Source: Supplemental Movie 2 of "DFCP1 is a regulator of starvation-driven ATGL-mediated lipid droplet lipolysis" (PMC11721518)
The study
The authors ask how the protein DFCP1 affects lipid droplet breakdown in cultured human cells, and whether it influences ATGL (adipose triglyceride lipase), the enzyme for the first step of triglyceride hydrolysis. They use live imaging, CRISPR knockout, binding assays and lipid analysis.

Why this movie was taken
It is a FRAP (fluorescence recovery after photobleaching) experiment in live U2OS cells expressing GFP-ATGL, shown in yellow. Left panel ("CTRL 4hS"): control cell; right panel ("DFCP1-KO 4hS"): DFCP1 knockout cell. Both were loaded with oleic acid for 20 h, starved in EBSS for 4 h, and incubated with the lipid droplet dye LipidTOX Deep Red; whether the dye is displayed here is unclear. White boxes mark the photobleached lipid droplets. Spinning disk confocal, 37°C; images were acquired every 5 s and bleaching was done about 1 min into imaging. The printed clock runs from 0 to 900 s. Scale bar 10 µm.

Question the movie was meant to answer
After bleaching, does GFP-ATGL signal return to the boxed lipid droplets, how much and how fast, and does this differ between control and DFCP1 knockout cells?

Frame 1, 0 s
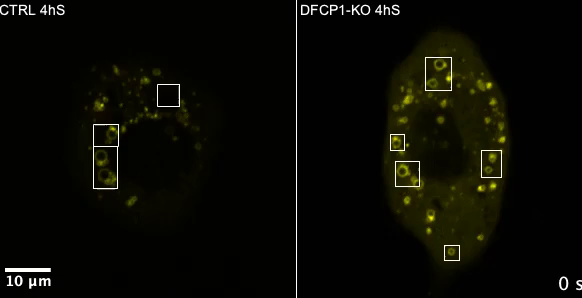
Both starved cells are holding GFP-ATGL on the surface of their lipid droplets, where the enzyme can reach stored triglyceride. Each larger droplet appears as a ring because the lipase sits on the phospholipid monolayer around a neutral-lipid core that it does not enter; the smaller ones are too small to resolve and look like filled spots. Oleic acid built up these stores, and four hours in EBSS should now favour their use: in other work, ATGL, boosted by its co-activator CGI-58, cuts the first fatty acid from triglyceride, and downstream lipases finish the job. DFCP1 also resides on droplets and ER-linked membranes, so its loss could alter how ATGL docks or stays there.

The droplets gather around a nucleus that largely excludes the lipase. The knockout cell also has a clear cytoplasmic haze of GFP-ATGL, a soluble or ER-associated pool that is barely visible in the control. That may reflect higher expression in this one cell rather than DFCP1 loss, and it could itself supply more replacement enzyme.

Nothing has been bleached yet: boxed rings are intact, though one control box holds no obvious ring. Bleaching will test whether bound ATGL exchanges with unbleached molecules from elsewhere in the cell or stays put.

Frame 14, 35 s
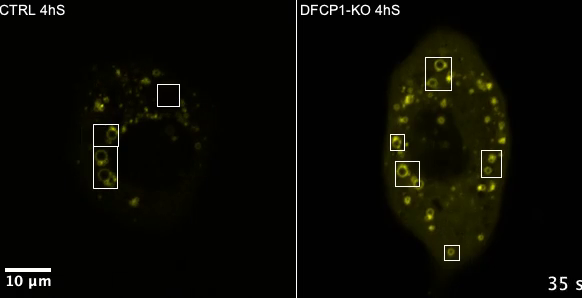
Both cells are still in the pre-bleach baseline, and the amount of GFP-ATGL on their droplets is holding steady: the boxed rings keep about the same brightness and diameter throughout these 35 s. That steadiness does not mean the lipase is fixed in place. Arrival and departure could be balanced, and only bleaching can separate that from stable binding. The unchanged ring size is also no sign that lipolysis is idle, since droplets in cultured cells generally shrink over hours.

The large boxed droplets barely move, whereas some small droplets and clusters outside the boxes, such as the one below the control nucleus, shift slightly. Thermal jostling in the cytoplasm or brief tugs along microtubules could both do this. Because the large droplets stay put, signal returning to their rings later can more safely be read as ATGL exchange than as new droplets drifting in. The knockout cell keeps its stronger cytoplasmic pool.

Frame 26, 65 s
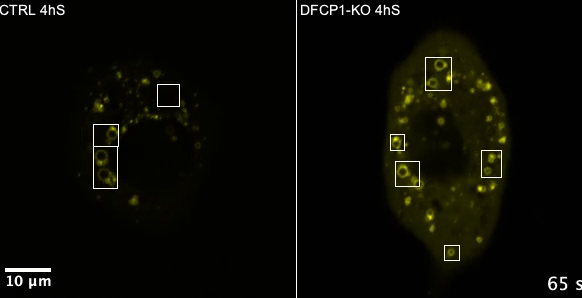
Neither cell's boxed droplets have lost their GFP-ATGL by 65 s, so bleaching has not yet registered and both cells are still at baseline. The large rings keep their brightness and size, and the knockout keeps its cytoplasmic pool. Imaging itself therefore causes little visible loss of GFP signal over this minute, and a sudden drop confined to the boxes could be credited to the bleach.

The small droplets keep jostling while the large ones hold position. In the knockout, a small ATGL-coated droplet at the upper corner of the box on the cell's right flank edges a little further inside. This qualifies the earlier note: recovery is safest to read on the individual large rings, because small droplets can carry lipase into a box without any exchange at the bleached surface. The movement is probably constrained diffusion in crowded cytoplasm, since it is short and shows no sustained run along a track.

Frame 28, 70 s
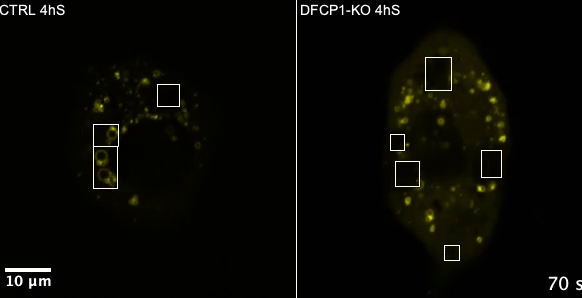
The knockout cell's boxed droplets have just lost their visible GFP-ATGL: rings that were intact at 65 s are dark at 70 s in all five boxes. The laser destroyed fluorescence, not the droplets or, presumably, the lipase itself, so bleached ATGL probably still coats them. The control's boxed rings remain intact, so its recovery must be timed from its own, later bleach.

The knockout's cytoplasmic haze also dims well beyond the boxes, while unboxed droplets stay comparatively bright. Soluble GFP-ATGL probably diffused through the bleached regions during the pulse, whereas droplet-bound enzyme exchanged too slowly to show the same loss; scattered laser light may contribute. This depletion leaves fewer fluorescent molecules to refill the droplets, so incomplete recovery would not by itself prove stable binding.

A ring crossing a box corner keeps a faint arc outside it, so its ATGL was not entirely bleached and could redistribute along the surface.

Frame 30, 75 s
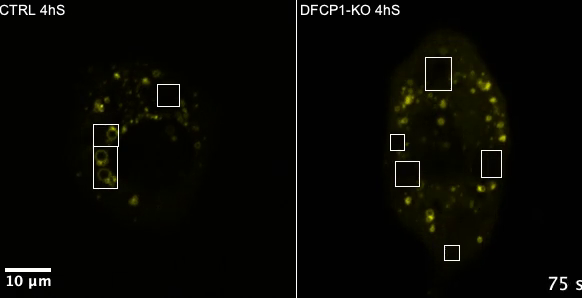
The knockout cell is still losing fluorescent GFP-ATGL rather than regaining it. Its cytoplasmic haze dims further between 70 and 75 s, while all five boxed regions stay dark. If the soluble pool were only mixing, loss outside the boxes should be matched by some gain inside, and none is visible. The bleach therefore probably continued into this interval, destroying the fluorescence of lipase that diffused into the boxes, so recovery may be better timed from about 75 s than from 70 s.

Unboxed droplets away from the boxes keep most of their signal, which supports the earlier reading that droplet-bound ATGL does not exchange appreciably with the soluble pool within seconds. The ring crossing a box corner loses much of its remaining arc without brightening inside the box. Further bleaching, by the laser's edge or as ATGL moves around the droplet surface, explains this better than redistribution alone.

The control's boxed rings are still intact.

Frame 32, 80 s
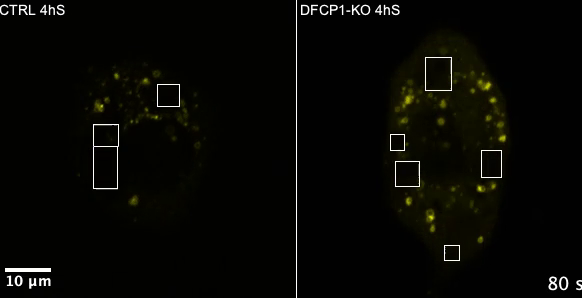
The control cell's boxed droplets have now lost almost all their visible GFP-ATGL: rings that were intact at 75 s are gone at 80 s, leaving only a faint trace in the upper of the two stacked boxes. The empty-looking box near the top of the nucleus held no clear ring, so it says little about droplet exchange. Control recovery should be timed from about 80 s, later than in the knockout.

Small droplets just outside the control boxes, one beside the upper box and one below the lower, also fade sharply, while more distant droplets keep most of their ATGL signal. Laser spill at the box edges explains this local loss better than lipase exchange. The control's thin cytoplasmic haze also falls, most strongly in the strip next to the stacked boxes, so its small soluble or ER-associated pool is depleted too. Both cells therefore start recovery with fewer fluorescent molecules to draw on, and the control had far fewer to begin with.

The knockout's boxed rings remain absent about 10 s after their loss was first seen, so any replacement of bound ATGL is still below detection.

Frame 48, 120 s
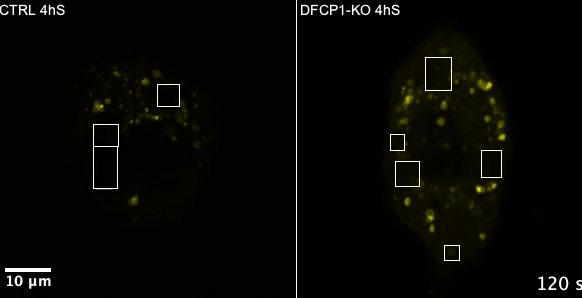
The knockout cell has just begun to put fluorescent GFP-ATGL back onto two bleached droplets, 45 to 50 s after its bleach. In the box near the cell's upper end, haze has refilled the cytoplasm around a round dark core, and a faint rim now edges that core. In the lowest box, a small filled spot has returned where the ring was, at roughly a quarter of its starting signal, haze included. The dark core is probably the droplet's neutral lipid, which ATGL does not enter, so this droplet survived the bleach and is being recoated in place.

The haze mixes back before the rims appear, so delivery through the cytoplasm is faster than binding. Overall the haze settles at a little under half of its level before bleaching. That depletion sets a ceiling on how bright the reloaded droplets can become until more unbleached lipase is released elsewhere.

The other three knockout boxes hold no clear droplet yet, and the control's boxes gain nothing visible about 40 s after its own loss. The difference is still too early to read as a genotype effect. Unboxed droplets largely keep their ATGL while some shift or change focus.

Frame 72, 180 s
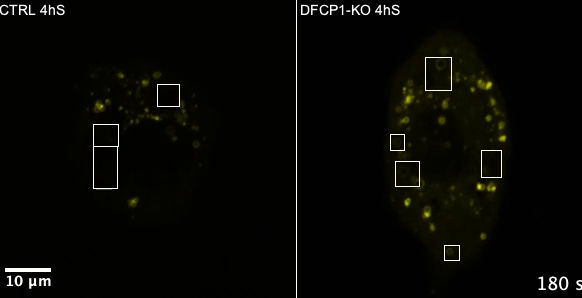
The knockout cell is now reloading fluorescent GFP-ATGL onto bleached droplets in most of its boxes. The faint rim seen at 120 s near the cell's upper end has become a clear ring, and the lowest droplet has brightened further; both carry roughly 30% of their starting signal. A dimmer ring surrounds the dark core in the larger left-flank box, a diffuse spot fills the small left-flank box, and only a faint spot shows in the right-flank box. Because these signals form where droplets already sat, arrival of new droplets is unlikely; unbleached lipase is probably binding from the soluble pool, in exchange for bleached molecules or at free sites.

The droplet crossing a box corner adds a useful detail. Its bleached side has filled in until it nearly matches the arc that escaped the bleach, while that arc has not dimmed. Lipase may spread around the monolayer, but sharing alone should have dimmed the arc, so new binding must contribute.

The control's boxes show no clear ring about 100 s after bleaching and remain within a few percent of their bleached level. This hints at faster reloading without DFCP1, although the knockout also has a larger soluble supply.

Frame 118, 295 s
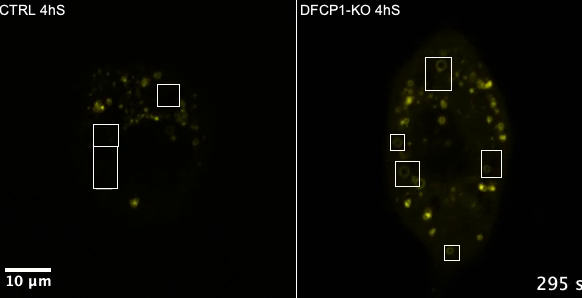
The knockout cell is now reloading fluorescent GFP-ATGL onto bleached droplets in all five boxes, about 220 s after the bleach. The rings near the upper end and in the larger left-flank box strengthen steadily, the droplets in the small left-flank and lowest boxes brighten, and a small ring gradually emerges in the right-flank box, where only a faint spot showed at 180 s. The clearer rings brighten in place and around most of their circumference, as expected if lipase binds from the surrounding soluble pool; entry at one contact site would have to be followed by fast spreading.

The haze refilled before the rings grew, so binding and release, rather than diffusion, probably set this minutes-long pace. The rings now hold about a quarter to a half of their own starting signal, while the haze itself holds a little under half. Being dimmer than unbleached droplets therefore does not show that most bound ATGL is fixed; much of the shortfall could come from bleached molecules now mixed through the supply.

The control still shows no clear ring about 215 s after its own bleach. Its rings began at roughly half the knockout's brightness, so a similar fractional recovery should already be visible. The genotype difference in these two cells is therefore not just a matter of dim signal, but the control's sparse soluble supply remains a caveat.

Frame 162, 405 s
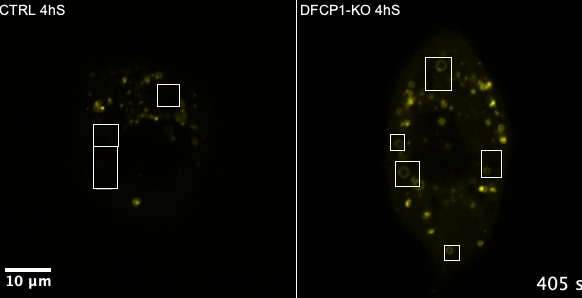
The knockout cell's bleached droplets are still gaining fluorescent GFP-ATGL, but more slowly. The larger left-flank ring and the small right-flank ring gain most since 295 s, while the others gain only slightly. They now hold roughly 30 to 50% of their own starting signal, and the rings stay close to their original places and sizes, so the gain still looks like lipase binding to existing droplets.

Slowing could mean that the readily exchanging ATGL has largely turned over, or that the recovering droplets are approaching the level of the depleted soluble pool, which is itself a little under half of its starting value. Unboxed droplets offer a test: if all bound lipase exchanged freely, bleached and unbleached droplets should converge on the same fraction of their starting signal. They are moving closer, because a droplet lying over the nucleus has faded by about a quarter as the bleached rings rise, but several bright unboxed droplets keep nearly all their signal. Those probably hold ATGL for many minutes even without DFCP1, whereas the bleached large droplets may have turned over much of theirs. Imaging bleaching could also contribute to the fading.

The control shows no clear ring about 325 s after bleaching, only a rise of a few percent at most, while its unboxed droplets remain visible.

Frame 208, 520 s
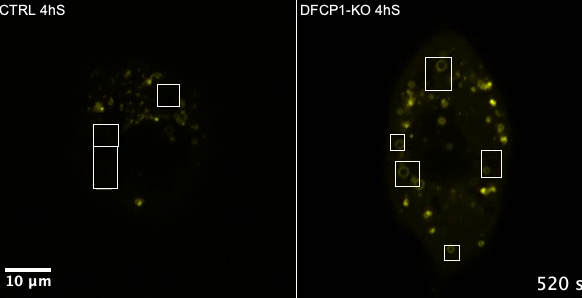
The knockout cell's bleached droplets are still slowly gaining fluorescent GFP-ATGL about 445 s after bleaching. The larger left-flank ring rises from about 29 to 34% of its starting signal over these 115 s, and the other four gain only a few percent. Most visible reloading came in the first few minutes, with each droplet reaching half of its present level within about one to three minutes of the bleach.

The slowing has two readings. A fast-exchanging fraction may be used up while other lipase stays bound, or the droplets may be nearing balance with a soluble pool left a little under half as fluorescent as before. These rings, at roughly 30 to 50% of their starting signal, are already close to that pool, so they do not themselves demand a large immobile fraction. Unboxed droplets, which keep much more of their signal in the same cytoplasm, are the stronger evidence for long-lived binding.

The small, bright pair below the right-flank box shifts position but keeps its signal, so ATGL travels with its droplets. The droplet in the lowest box has also drifted toward the box edge.

The control has no clear ring about 440 s after bleaching. Its distant droplets shuffle but remain labelled, and its boxed signal has regained only a few percent.

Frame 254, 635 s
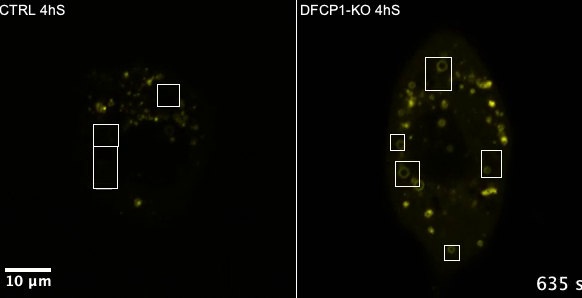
The knockout cell's bleached droplets are close to a plateau about 560 s after bleaching. The upper and both left-flank rings change little from 520 s, while the small right-flank ring and the lowest one still gain several percent. They hold between about a third and a little over half of their starting signal. Fluorescent GFP-ATGL is probably binding and leaving nearly in balance with a soluble pool that stays at about 40 to 50% of its starting haze.

Most neighbouring unbleached droplets remain brighter, and the best of them keep nearly all their signal, so some droplets hold lipase for over nine minutes without much exchange. The droplet over the nucleus has instead faded by about a third and is now not much brighter than the upper recovered ring. Exchange therefore seems to vary between droplets, though imaging bleaching could account for part of the fading.

The bright pair below the right-flank box draws into a more continuous, elongated cluster without losing signal. This is probably droplets pressing together or rotating; fusion cannot be judged at this resolution.

The control still shows no clear boxed ring about 555 s after bleaching, although a faint haze, well under a tenth of the starting signal, has returned to its lower box. A dim unboxed ring beside its nucleus stays detectable, so recovery to even that level should have been visible.

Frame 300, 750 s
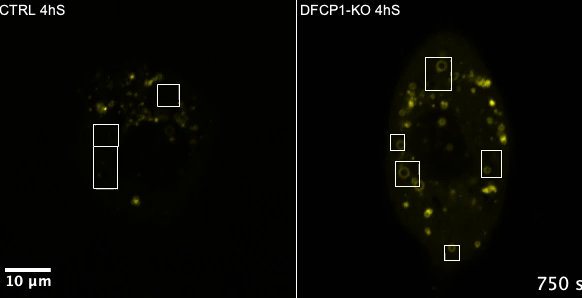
The knockout cell's GFP-ATGL is at its plateau about 675 s after bleaching: the five boxed droplets keep rings of steady size and gain no more than a couple of percent of their starting signal since 635 s. They stand at roughly a third to a half of that signal, about where the depleted soluble pool stands, so balance with that pool explains the plateau as well as a fixed fraction on these droplets would. Bright unbleached neighbours that have kept most of their lipase still point to long-lived binding there.

The bright cluster below the right-flank box turns and shows separate lobes again. Its joined look at 635 s was therefore probably droplets pressed together or overlapping, not a completed fusion.

The control still forms no clear ring about 670 s after bleaching, but its lower box is no longer blank. Thin haze now outlines a small dark core where one of the bleached rings sat, with a faint speck at its edge since about 710 s. The core is probably the surviving droplet, still in place, and the speck could be a little rebound lipase or a tiny neighbouring droplet. Slow reloading there is thus not simply loss of the droplet. The labelled droplet below its nucleus shifts by roughly half a micrometre and carries its ATGL along, so bound lipase persists there too.

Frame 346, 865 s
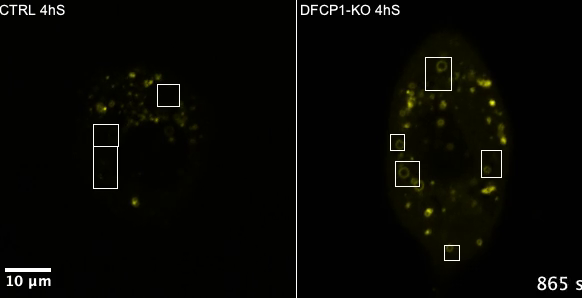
The knockout cell's bound GFP-ATGL is still at its plateau about 790 s after bleaching: all five boxes keep rings or arcs of steady size and strength, and most unbleached neighbours remain brighter. The lowest droplet now lies partly under its box outline because it has drifted, not because it has lost lipase. The unchanged ring diameters show no measurable droplet shrinkage over these two minutes, as expected if lipolysis takes hours to drain large droplets.

Small droplets keep rearranging in both cells. In the control, an elongated cluster beside the empty box near the top of the nucleus separates into distinct spots after about 805 s, so those droplets were probably touching or overlapping rather than fused. Each spot keeps its ATGL.

The control's lower box still holds faint specks at the edge of its dark core but no clear ring about 785 s after bleaching. Their persistence makes a passing droplet less likely, and the area of the bleached rings has regained about 9% of its starting signal, haze included. The knockout's droplets have regained about 35 to 50%, so the contrast holds when each is compared with its own start. This fits greater ATGL exchange without DFCP1, but confirming it needs many cells and correction for each cell's depleted pool.

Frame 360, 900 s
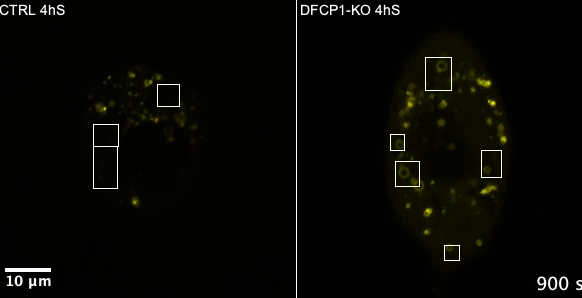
The recording ends with bound GFP-ATGL in the knockout cell still at its plateau. About 825 s after bleaching, the boxed droplets keep rings or arcs of unchanged size at roughly 35 to 50% of their starting signal, close to the fraction left in the soluble pool. These droplets may therefore have exchanged much of their lipase, mostly in the first minutes, while brighter unbleached neighbours held on to more of theirs.

Only small droplets rearrange. From about 880 s, the cluster below the right-flank box stretches and thins, and a bright spot higher on that flank resolves into two. Both keep their ATGL, as expected if touching droplets slide or turn.

The control ends with no clear ring about 820 s after bleaching and only about a tenth of its starting signal. Dark cores outlined by thin haze mark two of its bleached ring sites, so at least those droplets probably remain in place and near focus, with lipase around them but little on them. DFCP1 may normally limit ATGL binding or exchange, but these two cells cannot separate that from the knockout's larger soluble supply.

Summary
ATGL works at the droplet surface, so how much lipase binds there, and for how long, helps set access to stored triglyceride. At 0 s both starved cells carry GFP-ATGL as rings around larger droplets; the knockout cell also has a strong soluble pool. The bleach removes the knockout's boxed rings by 70 s and the control's by 80 s. It also dims the cytoplasm of both cells, in the knockout to about 40 to 50% of its starting haze, while most unboxed droplets keep their lipase, so bound ATGL exchanges slowly over seconds.

In the knockout, lipase is already returning to two droplets by 120 s, and rings show in all five boxes by 295 s. Gain slows after about 405 s and flattens by roughly 635 to 750 s, at about 35 to 50% of each droplet's starting signal. That is close to the level of the depleted soluble pool, so these droplets may have exchanged much of their ATGL. The control forms no clear boxed ring through 900 s, although its unboxed droplets remain labelled.

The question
The movie answers partly. GFP-ATGL returns to bleached droplets in the DFCP1-knockout cell: absent at 75 s, first visible at 120 s, half of its final gain within about one to three minutes of bleaching, and still incomplete at 900 s. The control regains only about a tenth of its starting signal by 900 s, haze and late specks included. Its rings began at about half the knockout's brightness, so dim signal alone cannot hide an equal fractional recovery. Thin haze outlines dark cores at two bleached sites from about 750 s, so those droplets probably stayed in place. The visible difference is clear in these two cells and fits DFCP1 limiting ATGL binding or exchange. Its cause is not settled, because the knockout has far more soluble lipase and there is one cell each. True exchanging fractions need traces corrected for the depleted pool and imaging loss, from many cells.

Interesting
1. The knockout cell has much more soluble ATGL (0 s). DFCP1 may help retain lipase on droplets, or this cell may simply express more. The paper's other movies favour caution: neighbouring control cells differ greatly in brightness, and knockout cells carrying the catalytically dead lipase show little haze. The difference is clear here; its cause is uncertain. Test: measure droplet-to-cytoplasm ratios in expression-matched or endogenously tagged cells, with DFCP1 rescue.

2. Droplets sharing a box reload unequally. The upper knockout box held two rings at 0 s; one reloads to nearly half, while the other site keeps a dark core with almost no rim through 900 s, so its droplet probably stayed but took up little lipase. Binding sites may differ between droplets. Confidence is moderate. Test: track droplets in 3D with a displayed lipid dye, alongside CGI-58 and perilipins.

3. Exchange may differ between droplet populations. Bleached rings end near the soluble pool's fraction, yet unboxed droplets keep roughly 70 to 100% of their signal in the same cytoplasm, suggesting long-lived ATGL on some droplets even without DFCP1. Confidence is moderate; imaging loss, focus and bleach damage could contribute. Test: photoactivate ATGL on single droplets and follow its loss, with and without CGI-58.

